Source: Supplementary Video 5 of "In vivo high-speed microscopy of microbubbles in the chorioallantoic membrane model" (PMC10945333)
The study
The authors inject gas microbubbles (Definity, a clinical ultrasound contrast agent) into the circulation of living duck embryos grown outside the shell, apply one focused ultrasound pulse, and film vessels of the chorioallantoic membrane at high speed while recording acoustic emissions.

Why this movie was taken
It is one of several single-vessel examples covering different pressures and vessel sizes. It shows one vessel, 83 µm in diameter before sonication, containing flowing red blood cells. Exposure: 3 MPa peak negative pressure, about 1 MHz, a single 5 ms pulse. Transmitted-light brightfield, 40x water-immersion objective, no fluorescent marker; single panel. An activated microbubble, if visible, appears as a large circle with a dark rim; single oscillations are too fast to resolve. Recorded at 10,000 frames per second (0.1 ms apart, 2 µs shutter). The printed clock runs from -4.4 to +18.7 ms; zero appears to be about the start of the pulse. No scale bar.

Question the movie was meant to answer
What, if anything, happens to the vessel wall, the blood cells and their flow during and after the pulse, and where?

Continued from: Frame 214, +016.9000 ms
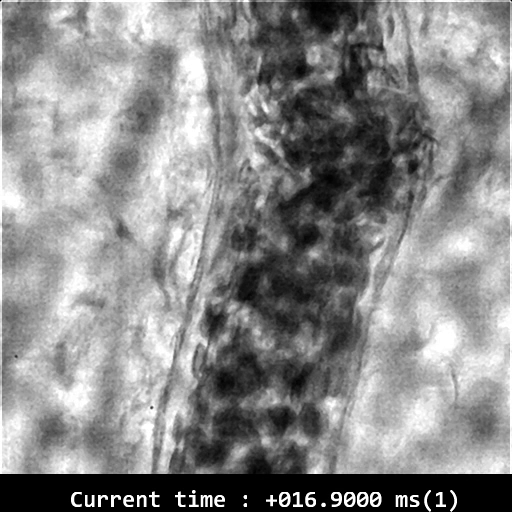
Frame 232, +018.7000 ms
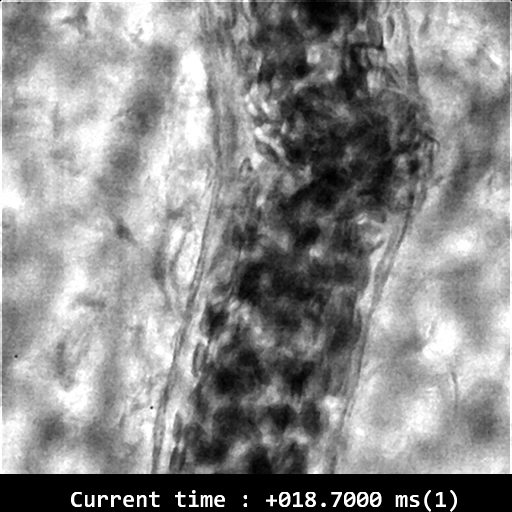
Upstream red cells continue to flow toward the bulge. The row of rounded cells and the slender cells beside the far endothelium advance together by up to about 0.9 µm in 1.8 ms, about 0.5 mm/s and thus at the resting rate. Inner cells at the bulge advance about 0.5 µm and downstream cells about 0.3 µm, so outflow is still well under half of its resting speed. Cells packed along the bulge's outer border do not advance, and their border with the mesenchyme holds.

The near endothelium's hooked end now looks more like a rounded loop beside cell-like outlines. Nearby red cells also sharpen without moving sideways, so slow settling in depth is likely. The forked appearance therefore depends partly on focus and is weak evidence for a torn edge.

At the end of the recording, the vessel keeps its bulge and doubled far wall almost 14 ms after the pulse ended. Lasting damage or distortion is thus concentrated along the bubble's path, with no visible spill of blood; a small breach or leak remains possible, as does later recovery.

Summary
This chorioallantoic vessel carries packed red cells inside a compliant endothelial tube tethered to soft mesenchyme. Before the pulse, cells flowed at about 0.5-0.6 mm/s within an intact wall. By clock 0 a dense body about 40 µm across, almost certainly an activated bubble or cluster, was already driving outward through one side. Viscous blood and tethered tissue followed, so the opposite endothelium invaginated by nearly 40 µm, peaking at +0.4 ms. The bubble had vanished from view by +0.5 ms, although the pulse continued, and the vessel recoiled, settling by about +2.2 to +2.5 ms with little rebound, as expected of a damped viscoelastic tissue.

The blood reversed. Upstream cells jumped back about 4 µm as the gas appeared, then cells from both ends rushed toward the site, downstream ones backward at up to some 26 mm/s. Upstream cells turned back briefly after about +1.2 ms. Image blur lifted between +4.9 and +5.0 ms, marking the end of the pulse. Upstream inflow then regained about 0.5 mm/s, while downstream cells drifted backward until about +6 ms, stalled, and from about +11 ms moved on at only 0.1-0.2 mm/s. A cell-filled bulge on the exit side and doubled lines in the far wall persisted to +18.7 ms.

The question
The movie answers this partly. It clearly shows that the wall and blood were pulled toward the bubble's path (+0.1 and +0.5 ms), then recoiled (+0.7 to about +2.5 ms), leaving deformation concentrated there (+6.5, +13.4 and +18.7 ms). Flow reversed for several milliseconds, longest downstream. Red cells lost their normal layering at the bulge, but those in focus at the margins show no visible bursting.

It does not show directly whether the near wall ruptured. Its line is partly untraceable at the bulge, and the border of the cells there does not advance. In a narrower vessel of the same series (41 µm, 2 MPa), by contrast, cells poured visibly into the tissue within milliseconds. The authors' caption for the present movie reports brief flow reversal, which the cells confirm, and leakage, which is not plain here but would fit the uneven flow. Small leaks and later bleeding lie beyond this view.

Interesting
1. After the pulse, blood entered the site at about 0.5 mm/s but left it at 0.2 mm/s or less, although both ends moved at similar speeds before. A leak, a stretching pouch, compaction of cells or flow at another depth could explain this. High confidence for the difference in this plane, low for the cause. Test: fluorescent dextran, thrombocyte labels, and minutes-long imaging at several depths.

2. The vessel recoiled while ultrasound continued, so the bubble lost its mechanical grip within about 0.5 ms. It vanished faster than its last visible motion would carry it out of view, which favours collapse or fragmentation over simple escape. The converging blood fits a space suddenly vacated. Moderate confidence. Test: align broadband acoustic emissions with wall displacement, and compare shorter pulses.

3. The far endothelium, which the bubble moved away from, kept doubled lines and a widened cell-poor layer. Invagination, seen in bubble-loaded mesenteric microvessels (PMC11798480), may have partly detached it; buckling or altered focus could also explain this. Moderate confidence for the change, low for the cause. Test: endothelial and basement-membrane labels with confocal stacks, or electron microscopy of the site.

